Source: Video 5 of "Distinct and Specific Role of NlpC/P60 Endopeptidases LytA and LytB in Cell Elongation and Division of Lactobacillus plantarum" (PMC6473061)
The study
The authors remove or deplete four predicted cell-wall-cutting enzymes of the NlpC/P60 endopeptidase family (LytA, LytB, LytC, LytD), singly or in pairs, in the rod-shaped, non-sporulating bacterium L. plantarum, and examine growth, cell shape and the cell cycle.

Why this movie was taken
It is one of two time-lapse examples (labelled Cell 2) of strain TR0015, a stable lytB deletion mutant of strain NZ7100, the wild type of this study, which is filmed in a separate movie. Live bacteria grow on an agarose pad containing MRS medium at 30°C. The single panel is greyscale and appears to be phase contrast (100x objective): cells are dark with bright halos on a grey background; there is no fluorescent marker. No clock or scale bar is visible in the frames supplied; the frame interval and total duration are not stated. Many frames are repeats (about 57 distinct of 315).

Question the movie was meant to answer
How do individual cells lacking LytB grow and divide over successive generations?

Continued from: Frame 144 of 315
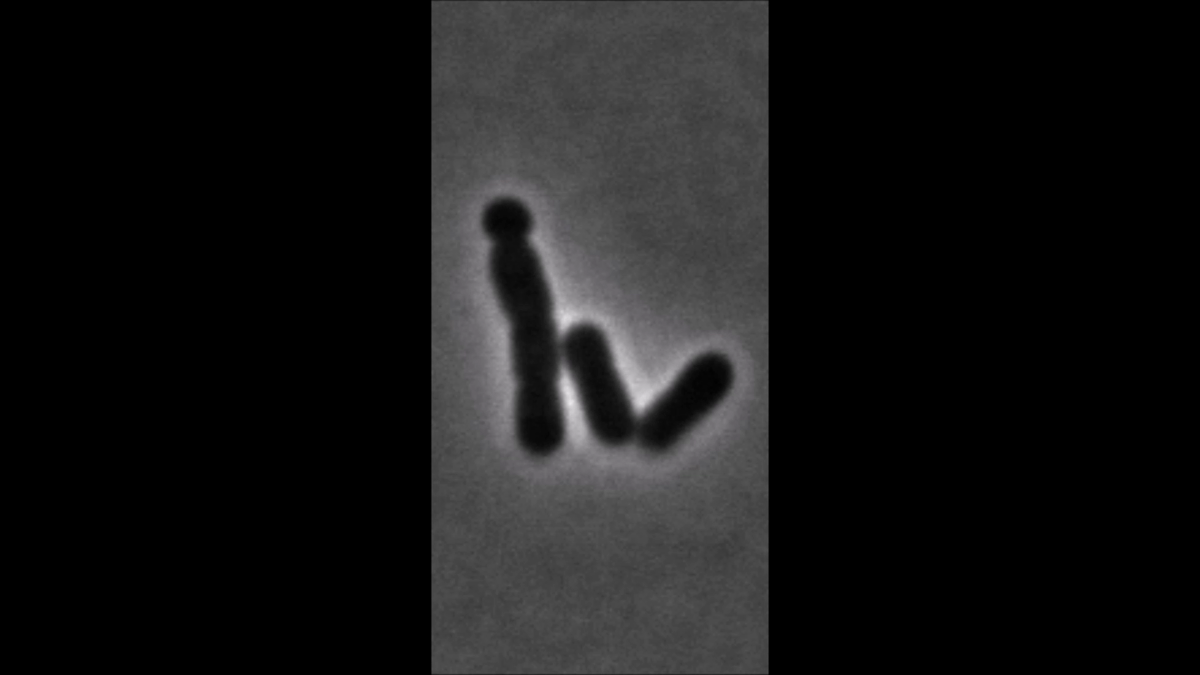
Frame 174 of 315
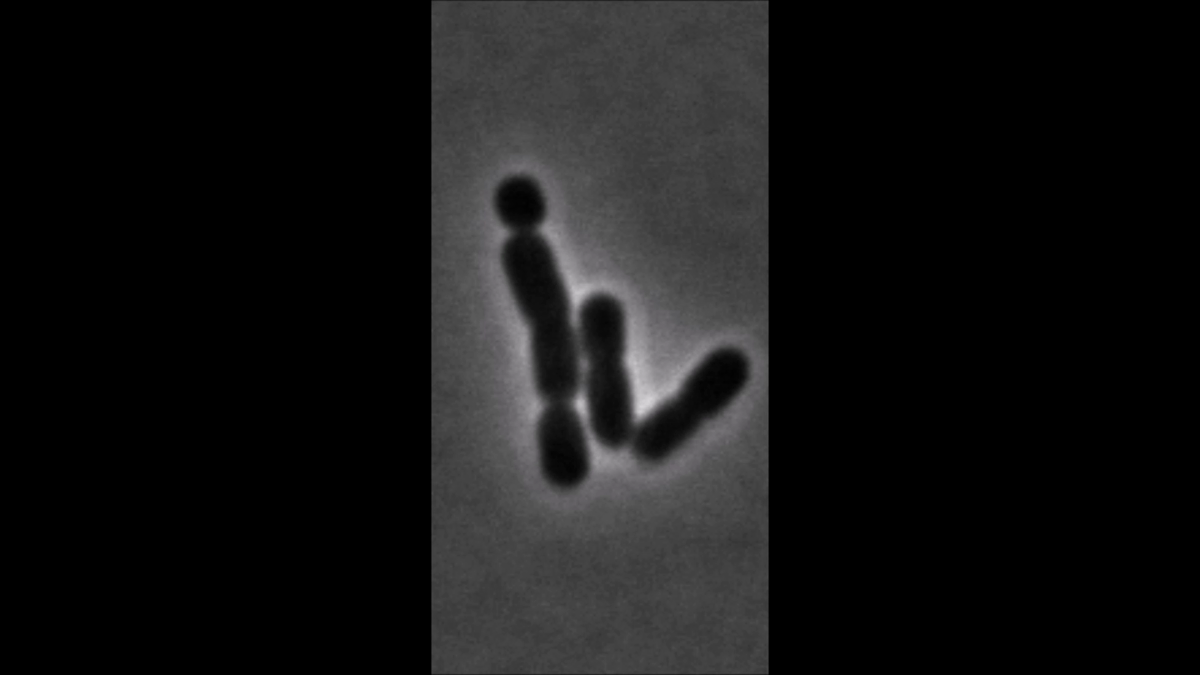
The upper founder is now dividing at several sites at once without LytB, and out of order. The neck beside its round end narrows further, and the weak dip toward the opposite pole quickly becomes a second deep neck, while the older midcell waist stays shallow and bent. Septal wall may already have closed at that waist without hydrolases splitting its rim, or its constriction may have stalled. If it has closed, the new neck lies near the middle of the lower half, so it is probably an ordinary next-generation division, and only the round end is clearly off-centre. That end enlarges slightly, suggesting it is still growing, though whether it contains DNA is unknown.

The two lower daughters now each form a two-sided waist. The outer cell's lies close to midcell; the inner cell's sits somewhat toward the pole beside the founder. The inner cell also swings nearly parallel to the founder, yet still touches its sister, so another round starts before clear parting.

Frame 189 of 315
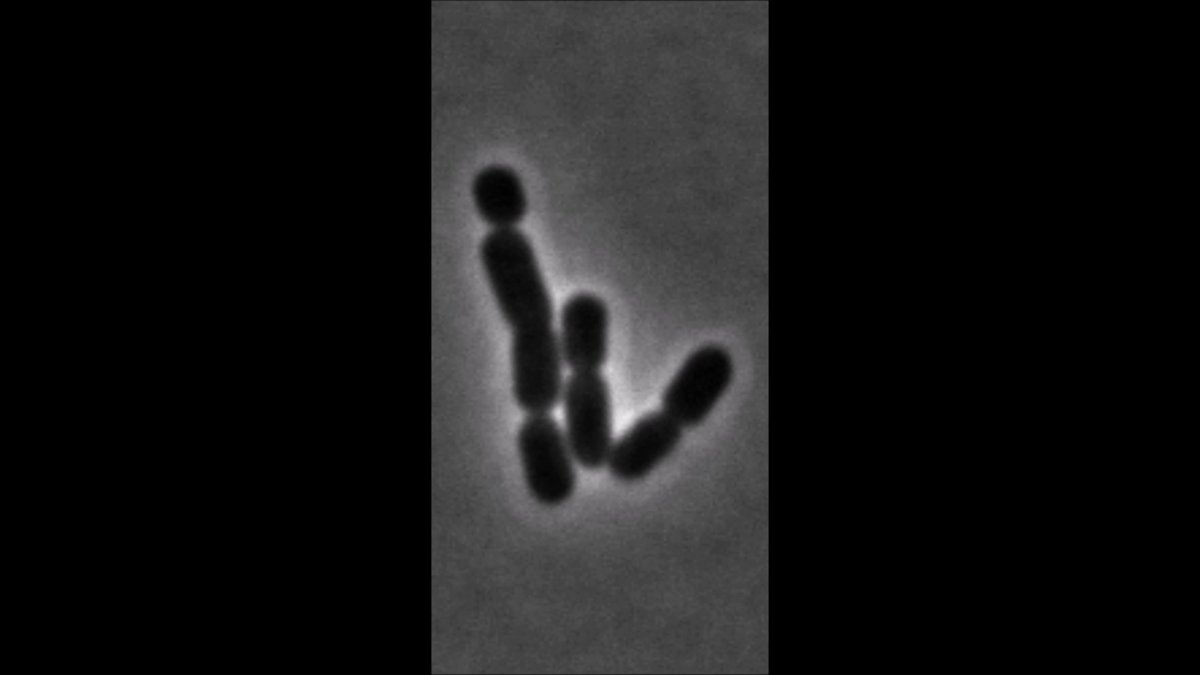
Both daughters of the lower founder are carrying their divisions forward almost in step without LytB: their shallow waists deepen into clear necks while each cell lengthens by roughly an eighth. Remaining hydrolases are probably splitting the outer rims of new septa. The outer cell's halves are similar and begin to bend slightly at the neck. The inner cell's half beside the founder is clearly shorter, so this septum is moderately off-centre, though a single cell cannot tie that to LytB loss.

The upper founder's two deep necks narrow further, its lower one now paler and probably close to a finished septum, yet the bent midcell waist still hardly changes. Its splitting therefore remains out of order.

The founder's round end stretches into a short oblong at similar width. That growth makes an inert, DNA-free minicell less likely, without excluding it. The two lower daughters fold a few degrees closer but still touch, so both are well into another division while apparently linked.

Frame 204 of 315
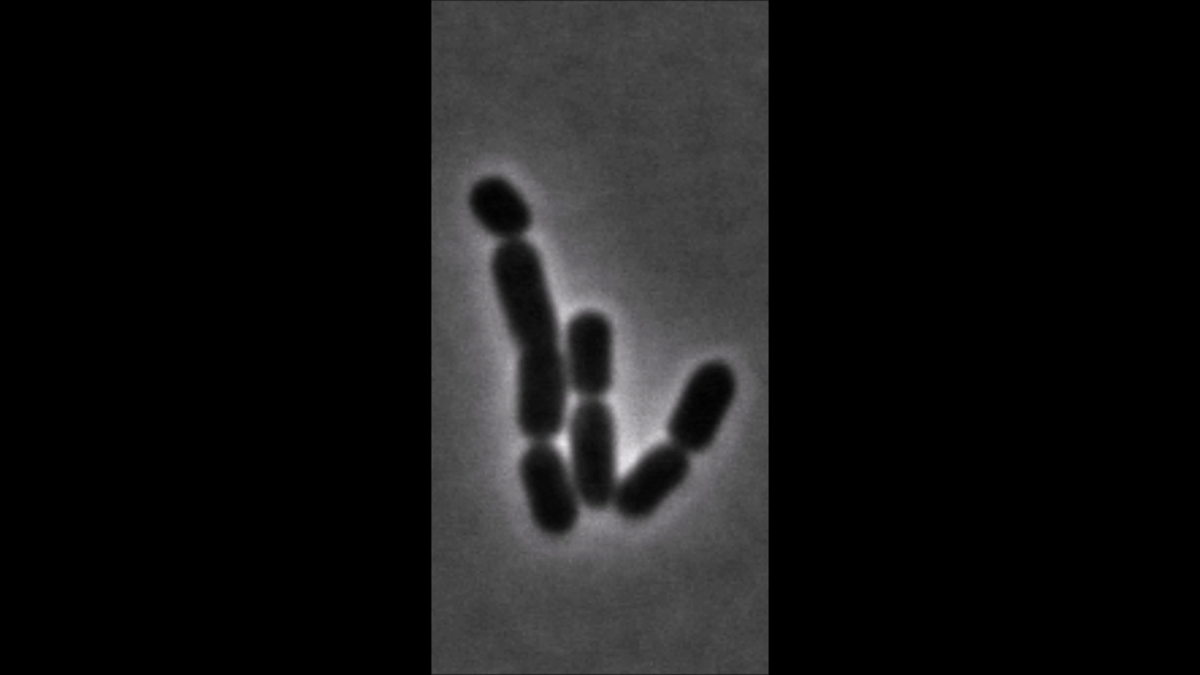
The newest divisions are passing from constriction to probable cell separation without LytB. The inner lower daughter's neck pinches quickly to a pale, narrow bridge between two rounded ends, so its septum is probably complete and the remaining hydrolases are splitting it fairly evenly around the rim. Its halves stay aligned and unequal. The outer daughter separates differently: its distal half, already bent at the neck, folds a few degrees more toward the inside of the V to about 20 degrees, with a clear notch on the outer flank. This is a milder form of the hinge seen in its parent and suggests uneven wall splitting, perhaps helped by friction with the agarose.

The upper founder's short end also swings outward by about 20 degrees at its neck, so that connection is now flexible and its septum is probably closed. The end keeps lengthening, further weakening the inert-minicell idea. The founder's lower neck is paler and thinner, yet the older midcell waist remains shallow. Most rods elongate at steady width, while the two lower daughters still touch at their original joint.

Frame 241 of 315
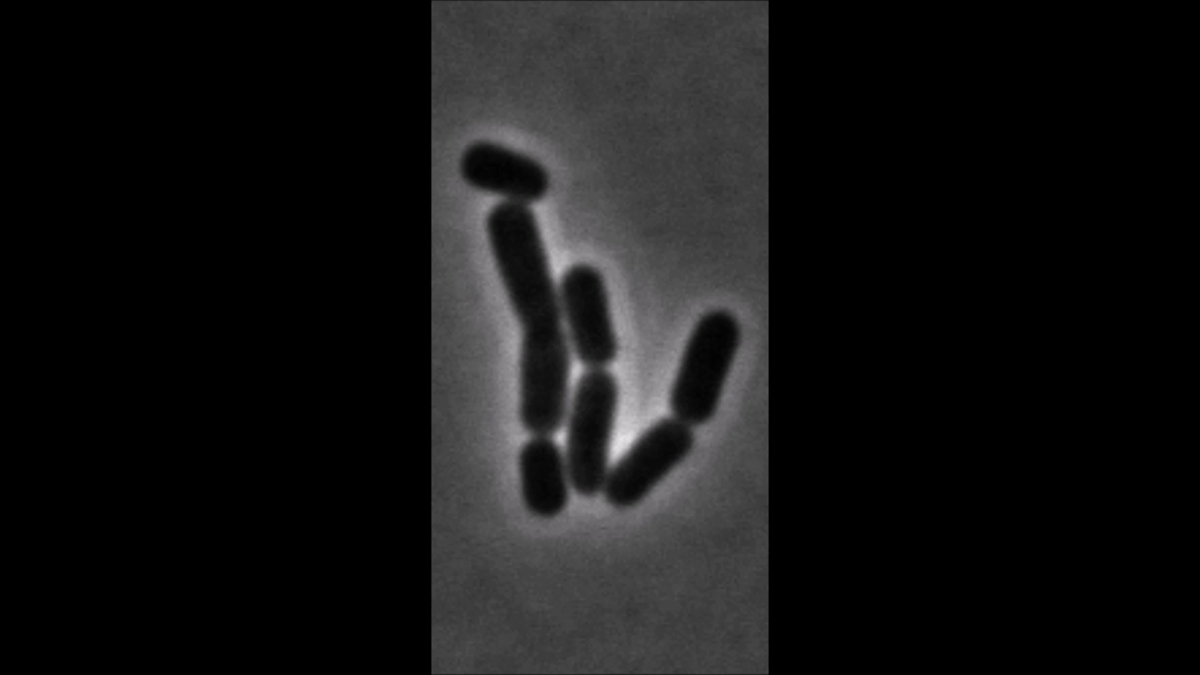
After several splits, most cells have returned to elongating without LytB. The four lower descendants lengthen by roughly a fifth at steady width and show no new waists. Their joints bend but hold: the inner pair kinks at its thin pale neck, and the outer pair folds a little further. Remaining hydrolases have probably opened these septa more than they have freed the cells.

The upper founder's short end grows by about a quarter and swings nearly crosswise, so it is a viable small cell rather than an inert minicell, though its DNA remains unseen. The central segment also lengthens, but its old bent waist stays unsplit.

The founder's lowest segment behaves differently: it shortens by roughly a seventh in one step, realigns, then stops lengthening while its neighbours grow. Sudden turgor loss, perhaps from a wall or membrane leak, could explain this, although tilting could account for the initial shortening. It remains phase-dark, so lysis is not evident.

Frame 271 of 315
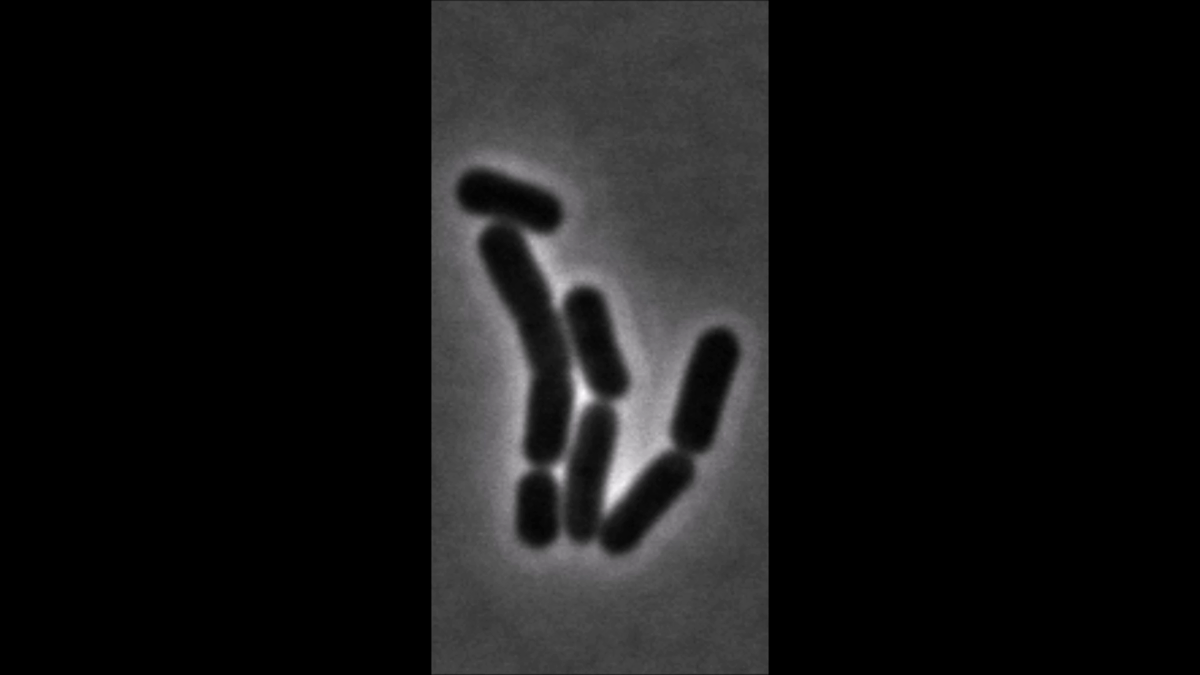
A second compartment of the upper founder now contracts and stops growing, which suggests that its old bent waist contains a closed septum. Above the waist, the cell lengthens by roughly a fifth. Below it, the segment first keeps lengthening by nearly a tenth, then loses about 15% of its length in a single step between images, turns darker and stays short. This closely resembles the earlier contraction of the lowest segment, which still has not lengthened. Two neighbouring compartments may therefore have lost turgor one after the other, perhaps through wall damage near their shared neck. Shrinking with darkening fits loss of water while the macromolecules stay inside. Both remain phase-dark, so neither has visibly lysed, and tilt or a misplaced waist could exaggerate the shortening. The waist still does not split, so delayed septal cutting now looks likelier than stalled constriction.

Elsewhere, growth continues without LytB: the short end gains about a quarter, and the lower descendants roughly 10–20%, without clear new necks. The inner pair kinks further at its thin contact, opening toward the founder, but its poles still touch, so separation remains slow.

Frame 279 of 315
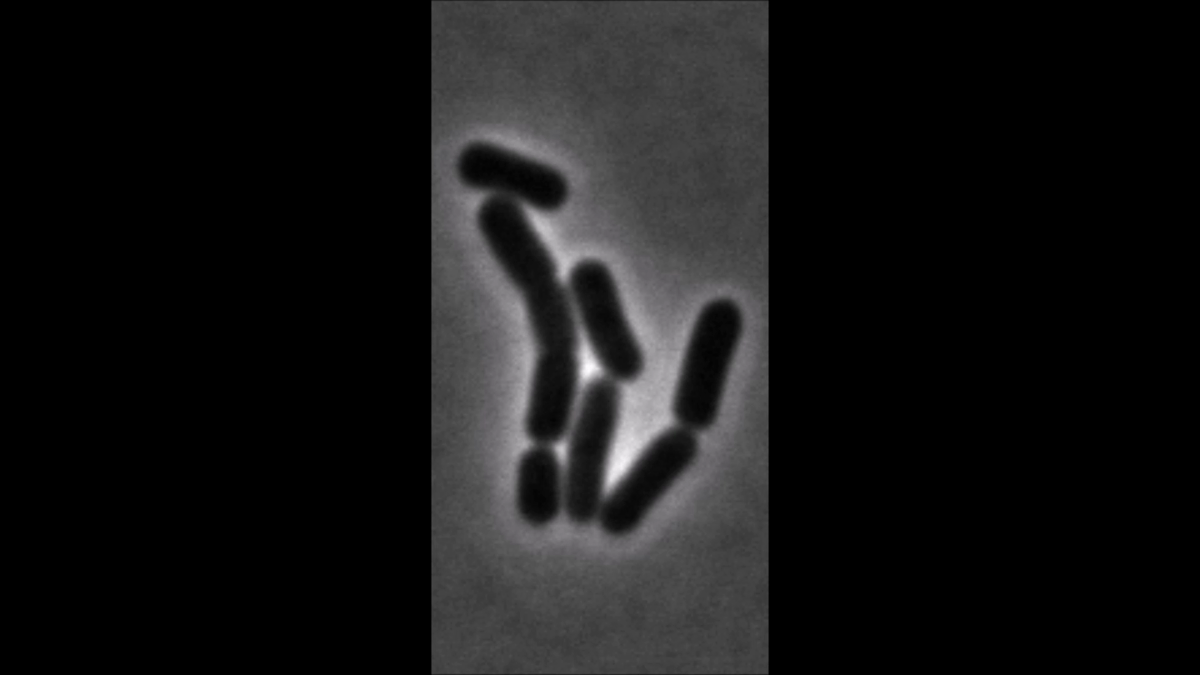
The live part of the upper founder is probably entering another division without LytB, although its old septum remains unsplit. Between the short end and the old bent waist, the cell lengthens by about 7%, and faint dips near its middle become a clearer two-sided waist at a bend. New septal wall is probably forming there while hydrolases begin opening its rim, though pressure from the neighbouring rod could contribute to the bend.

Below the old waist, the two short segments stay essentially the same length and dark. The earlier contraction has therefore neither reversed nor progressed to visible lysis, and the sharp growth difference across the waist further supports a closed septum with delayed splitting.

The upper cell of the inner pair gains roughly 7%, whereas the short end and the other lower descendants gain only a few percent. The inner pair's poles slip farther sideways past each other, suggesting that any remaining septal link is thin or gone, although they remain in contact.

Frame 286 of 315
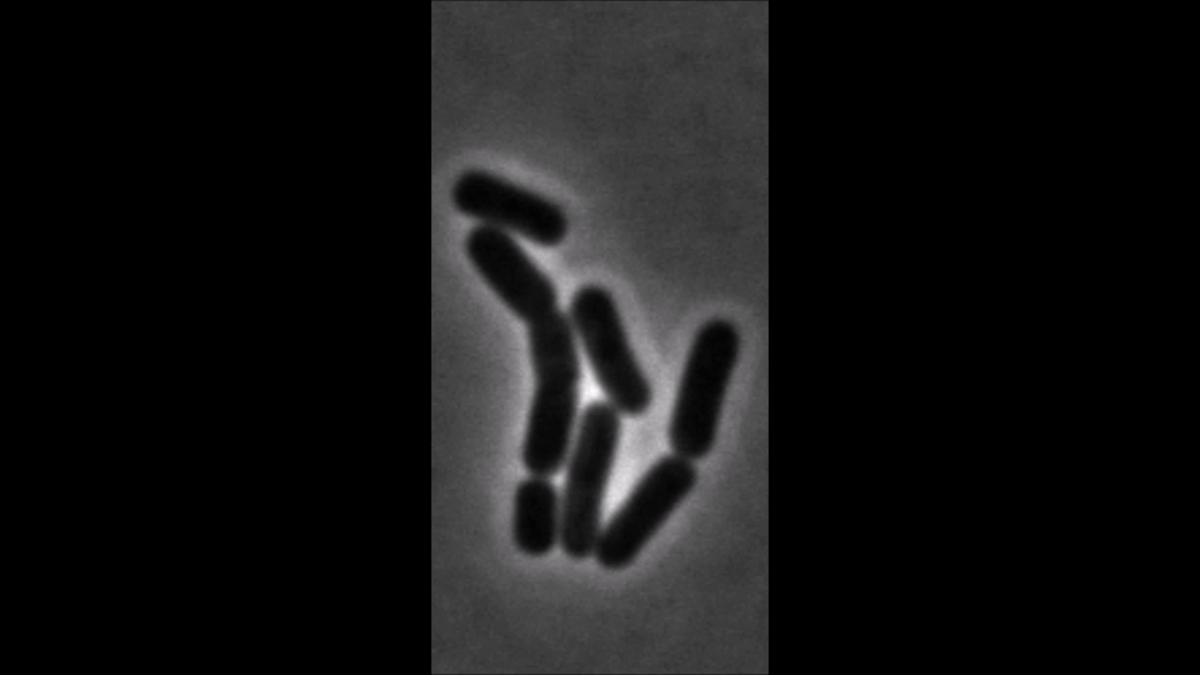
The living upper-founder cell is now advancing its new division without LytB. The waist between the short end and the old bent septum folds roughly 12° further, and both flanks now carry clear notches, making this a convincing division site. Its half next to the short end is the longer one, so the site is moderately off-centre. Septal wall is probably well built there and its rim beginning to split, with crowding by the neighbouring rod perhaps adding to the bend.

Growth elsewhere resembles the earlier pattern: the short end and the four lower descendants each gain roughly 4–10% at fairly steady width. The two segments below the old waist stay essentially the same length and dark, so they remain arrested without visible lysis, and that waist still does not split.

The inner pair's poles slide past each other and now overlap side by side, so their septal link is probably gone and only contact remains. The outer pair's joint and the base of the V still hold.

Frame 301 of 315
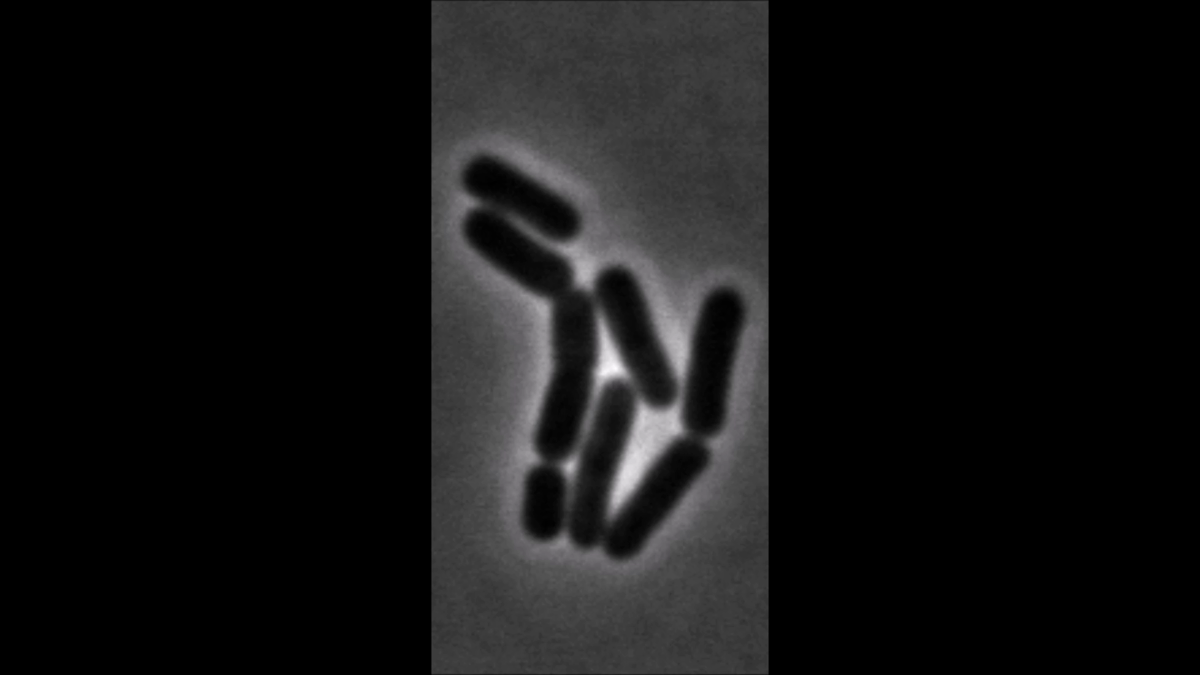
The living upper-founder cell is now splitting its newest septum without LytB, so this division has probably moved from constriction to separation. Its two halves fold roughly 20° further in two similar steps, and the outside of the bend opens into a notch between two rounded poles while the inner corner stays joined. This is another hinge-like separation, probably because remaining hydrolases, or growth stress, break the septum's rim on one side first. Both halves lengthen by about a tenth as the longer one swings almost parallel to the short end.

The old waist just below remains unsplit, so a younger septum has overtaken it. The compartment above it grows and looks clearly paler than the arrested one below, further support for a sealed septum there. Both arrested segments hold their length to within a few percent without lysing.

The four lower descendants gain roughly 5–12% at fairly steady width. The inner pair's poles overlap further as they grow past each other, while the outer pair's narrow joint and the base of the V still hold.

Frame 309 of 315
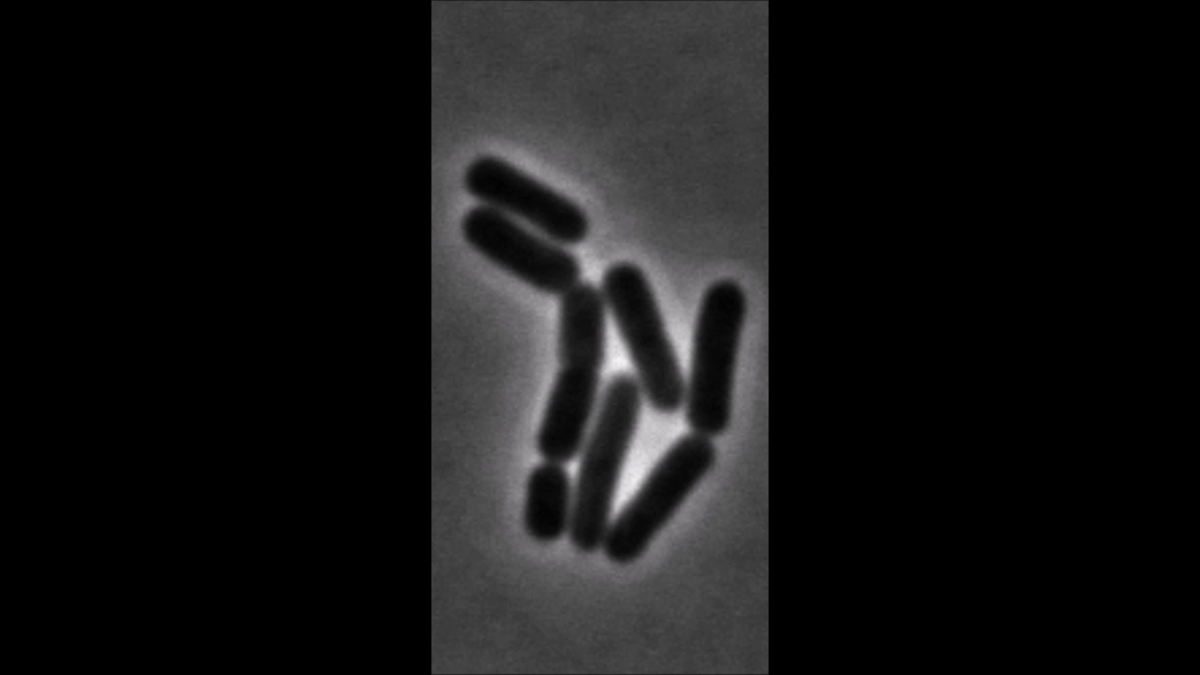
The oldest septum in the upper founder still does not split, long after younger septa separated without LytB. At the old waist the bend stays near 20–25 degrees and the outer flank keeps only the slight dip it had before, so nothing shows that its rim is opening. The compartment above stays clearly paler than the one below, which remains consistent with a sealed septum between them, although crowding and softer focus could exaggerate the contrast. The compartment below may be lengthening again: it is now several percent longer than just after its contraction, its first hint of recovery, but the change is close to what can be resolved. The lowest segment has neither resumed growth nor lysed, so the two compartments may no longer be arrested alike.

The newest joint above narrows further and folds only about 5 degrees more, with the halves still held at its inner corner, so hydrolases are probably thinning the last of that link. The other growing cells gain only about 1–4% in this short step, without clear new waists. The inner pair's lower cell remains paler than its neighbours and has been elongating, so its pallor more likely reflects lower density or a slight focus difference than leakage.

